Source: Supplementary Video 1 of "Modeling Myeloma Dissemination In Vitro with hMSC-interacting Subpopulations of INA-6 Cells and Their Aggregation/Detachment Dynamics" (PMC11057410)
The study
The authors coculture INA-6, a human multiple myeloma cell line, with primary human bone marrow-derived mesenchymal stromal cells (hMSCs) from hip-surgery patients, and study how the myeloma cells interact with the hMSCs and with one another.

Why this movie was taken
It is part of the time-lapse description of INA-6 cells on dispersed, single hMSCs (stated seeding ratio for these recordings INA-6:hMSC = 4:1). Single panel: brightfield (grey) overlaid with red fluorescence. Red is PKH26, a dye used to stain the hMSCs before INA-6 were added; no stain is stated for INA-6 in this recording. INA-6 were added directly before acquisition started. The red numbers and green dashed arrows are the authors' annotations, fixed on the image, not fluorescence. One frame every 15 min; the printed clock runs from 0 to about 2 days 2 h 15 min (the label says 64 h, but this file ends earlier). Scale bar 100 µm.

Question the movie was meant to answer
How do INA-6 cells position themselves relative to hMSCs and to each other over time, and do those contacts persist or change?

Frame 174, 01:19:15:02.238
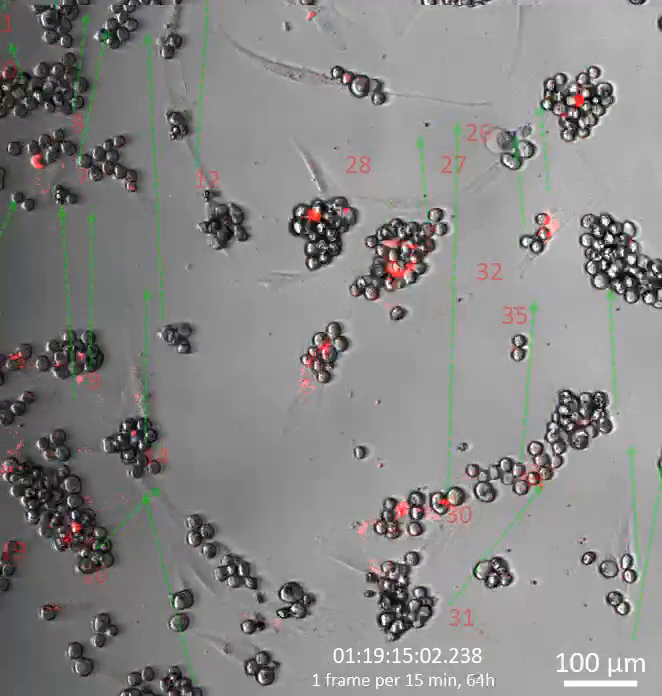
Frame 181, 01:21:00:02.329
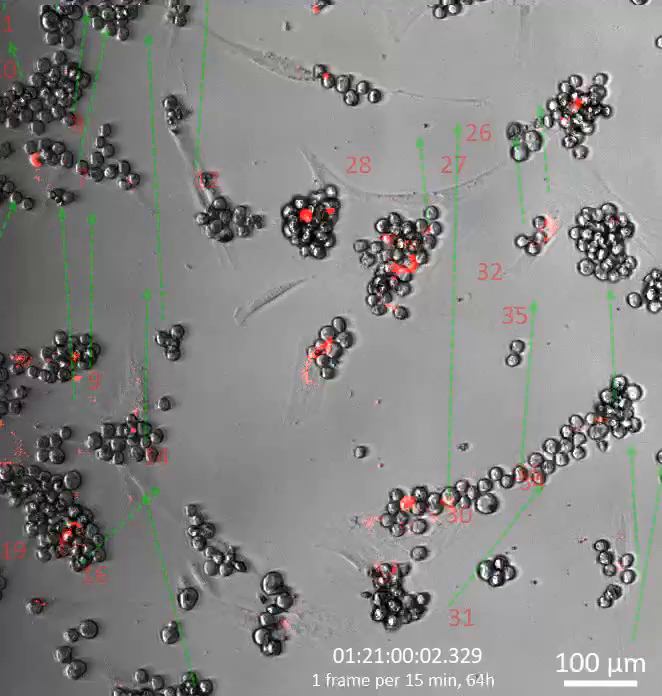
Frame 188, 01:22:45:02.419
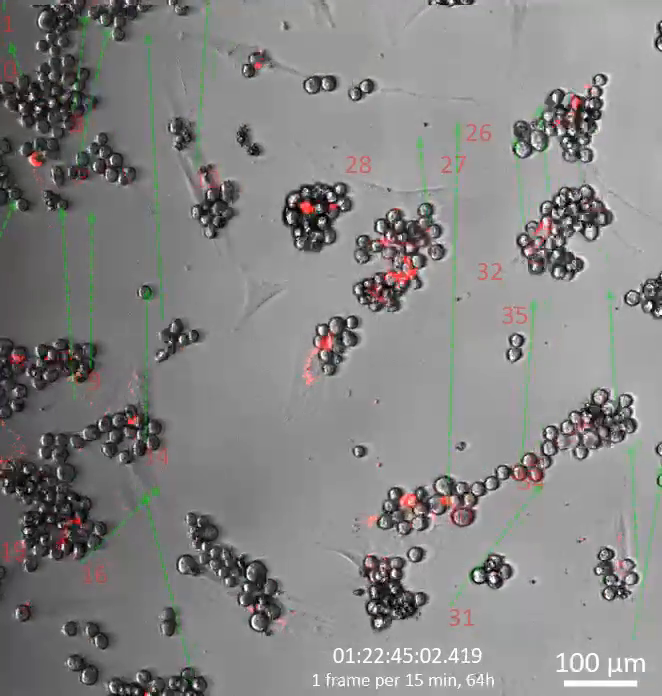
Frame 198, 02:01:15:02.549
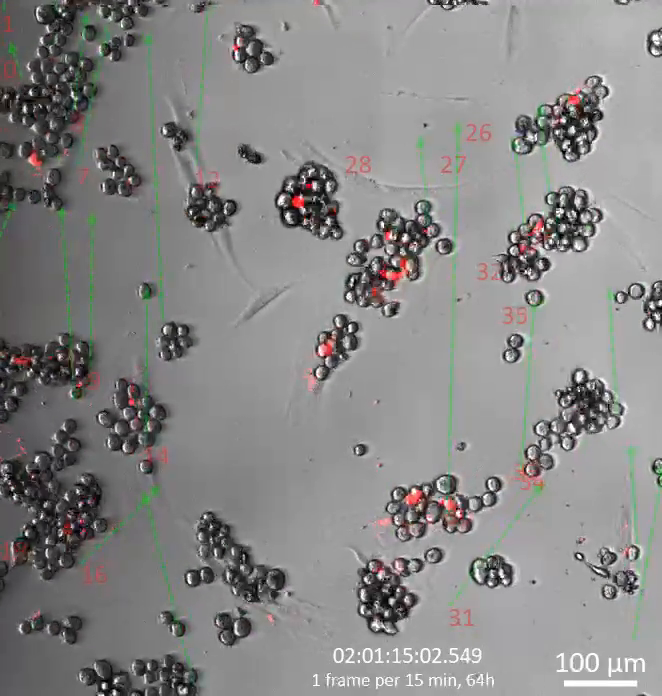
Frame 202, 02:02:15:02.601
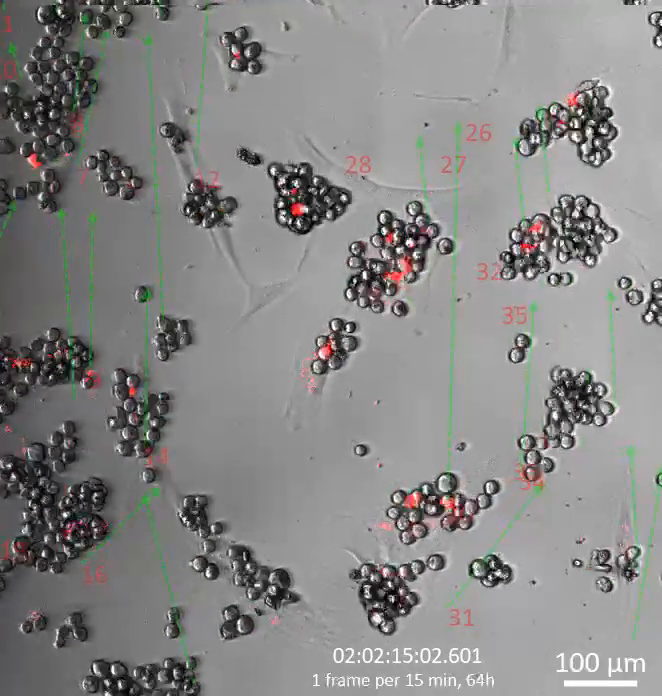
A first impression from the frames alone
A very long, smoothly curved stromal edge briefly spans separate tumour aggregates. Seen: a thin continuous arc becomes clear around frames 179-181, running from beside the outer central mass toward the trio near the upper-right aggregate, roughly 250-300 µm by the scale bar. Its right-hand part is lost by about frames 188-190, while a shorter left-hand arc remains to the end. The notes do not describe it. Established: cell edges held at separate adhesions and pulled inward by line tension form concave arcs. Inference: this may be the edge of a very flat, barely stained hMSC, or a slack process linking aggregates. The trio lies close to the upper-right aggregate over the same period. Such barely visible stroma could explain movements attributed to drift or to an unseen process.

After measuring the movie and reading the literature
A faint stromal edge briefly spans tumour clumps
A long curved line seen once between myeloma cell clumps is a real, very faint edge of one or two support cells, and the nearby tumour cells did not visibly move when part of it disappeared.

What cannot be tested here comes first: there is one arc, in one movie, without a membrane or actin label, without cutting, and with a fixed green arrow over its middle. Tension and the number of cells involved are inferences.

Human marrow stromal cells spread into thin sheets and arms that brightfield barely shows. The arc is such a structure. At frame 181 it runs about 240 µm and fits a circle of radius about 300 µm to 1.5 pixels. It covers 92% of its path above threshold, against a 99th percentile of 70% elsewhere; the only placement to match it on repeat overlapped the arc itself. It moves about 13 pixels sideways while debris stays within about 3, so it is not a seam.

It is not new at 173. A stromal arm with PKH26 specks lay on nearly the same left track at frames 60-72. Both halves were clear together in 7 of 46 usable frames, 175-184; the left alone in 16, the right alone in 0, neither in 23. Most frames were unusable because tumour cells covered the track. By eye a right arm is separate at 104-119 and meets the left at an angle at 122-124, but its automated score there is contaminated by neighbouring cells. At 179 and 181 the halves join within 1-4 pixels, as a single edge would. I therefore hold two arms end to end only narrowly (50%) over one continuous flat cell (42%).

The right part weakens clearly from 183 and is absent in 15 of 15 frames from 188, while the left part persists in 15 of 15. Frame 188 is a codec rewrite, so the final step looks sharper than it is, but the fading began earlier and a second thin line survives the same rewrite.

Nothing shows the arc pulling tumour cells. Before the loss the trio moves up, toward the upper-right rosette. At the loss its centroid stays at (528,137), and its template step of 2 pixels is within ordinary steps. One event at 15-minute sampling cannot exclude a fast or anchored recoil.

The stromal-edge reading is supported, the link between aggregates is disfavoured, and the suggestion that such an edge explains drift is untested. I found no report of it in the passages, Figures 1-3 and 7, or the supplements consulted. Concave circular cell edges are established (PMC8391736). What remains is an ordinary example and a caution, from this one arc, that PKH26 red can miss the reach of stroma.

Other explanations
1. One very flat hMSC with a continuous free edge that then loses its right anchor: about 42%. For: single-circle fit rms 1.5 px, close join at 179-181, continuous to the eye across the arrow at 181, 0 of 46 frames with right alone. Against: left arm alone early and late, angled meeting at 122-124, break near x 455-470 at 187.
2. Slack thread or nanotube joining the aggregates: about 4%. Against: band with double contour at 174, dye specks, no trio response. Not excluded by pixels alone.
3. Left-behind retraction fibre: about 3%. Against: it shifts sideways about 13 px between frames 176 and 195 (y at x 400: 198, 191, 185), while debris stays within about 3 px. Some frames (172, 178, 184) jumped to another band at the search edge, so only clean frames are used.
4. Seam, optical or codec edge: about 1%. It is curved and moves; codec rewrites only alter apparent onset and end.
5. Focus loss explaining the right side only: unlikely, as the left part rises from 5.9 to 7.1 at the same step.

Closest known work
Nearest: PMC8391736 (opened by passages): cell contours between adhesions form concave, near-circular actin arcs with R = line tension / surface tension. Same: concave, near-circular contour. Differs: U2OS cells, typical R about 10 µm, actin and force shown; here R about 300 µm with no actin or force. Left as new: only an unlabelled example in an hMSC-myeloma coculture.
PMC9926842 (opened by passages): MSC retraction-fibre and migrasome networks attract haematopoietic cells. Differs: this arc moves sideways and no migrasome marker is used.
PMC8307863 (opened by passages): myeloma-derived nanotubes to BM-MSCs. Differs: fluorescent thin tubes.
PMC10482382 (search opening only): actin cables at concave fronts.
PMC11057410 (source, opened by passages).

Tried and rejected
Withdrawn: the earlier 20 px shift (the frame 172 value sat at the search limit; clean frames give 13 px) and the earlier 70% for two arms. Seam or codec edge as the whole cause: rejected. Contrast control band 30 px above: invalid for the right part, where it overlapped cells and labels. One null window in a check and the background windows after 194 in a check contain structure or cells. The left-end score in a check often locks on cells (y about 205) or the label 27, so it is not used as a test of the left arm at frames 92-119 or after 164. Contrast sign cannot tell halves apart: the tracer flips between bright and dark side. Junction fits were erratic in some frames (+15 px at 180; +4 to -5.5 px in 182-187). Right-path positions after 188 are noise. Recoil test at 187-188 found no displacement; n = 1, slow sampling, no positive control for recoil.

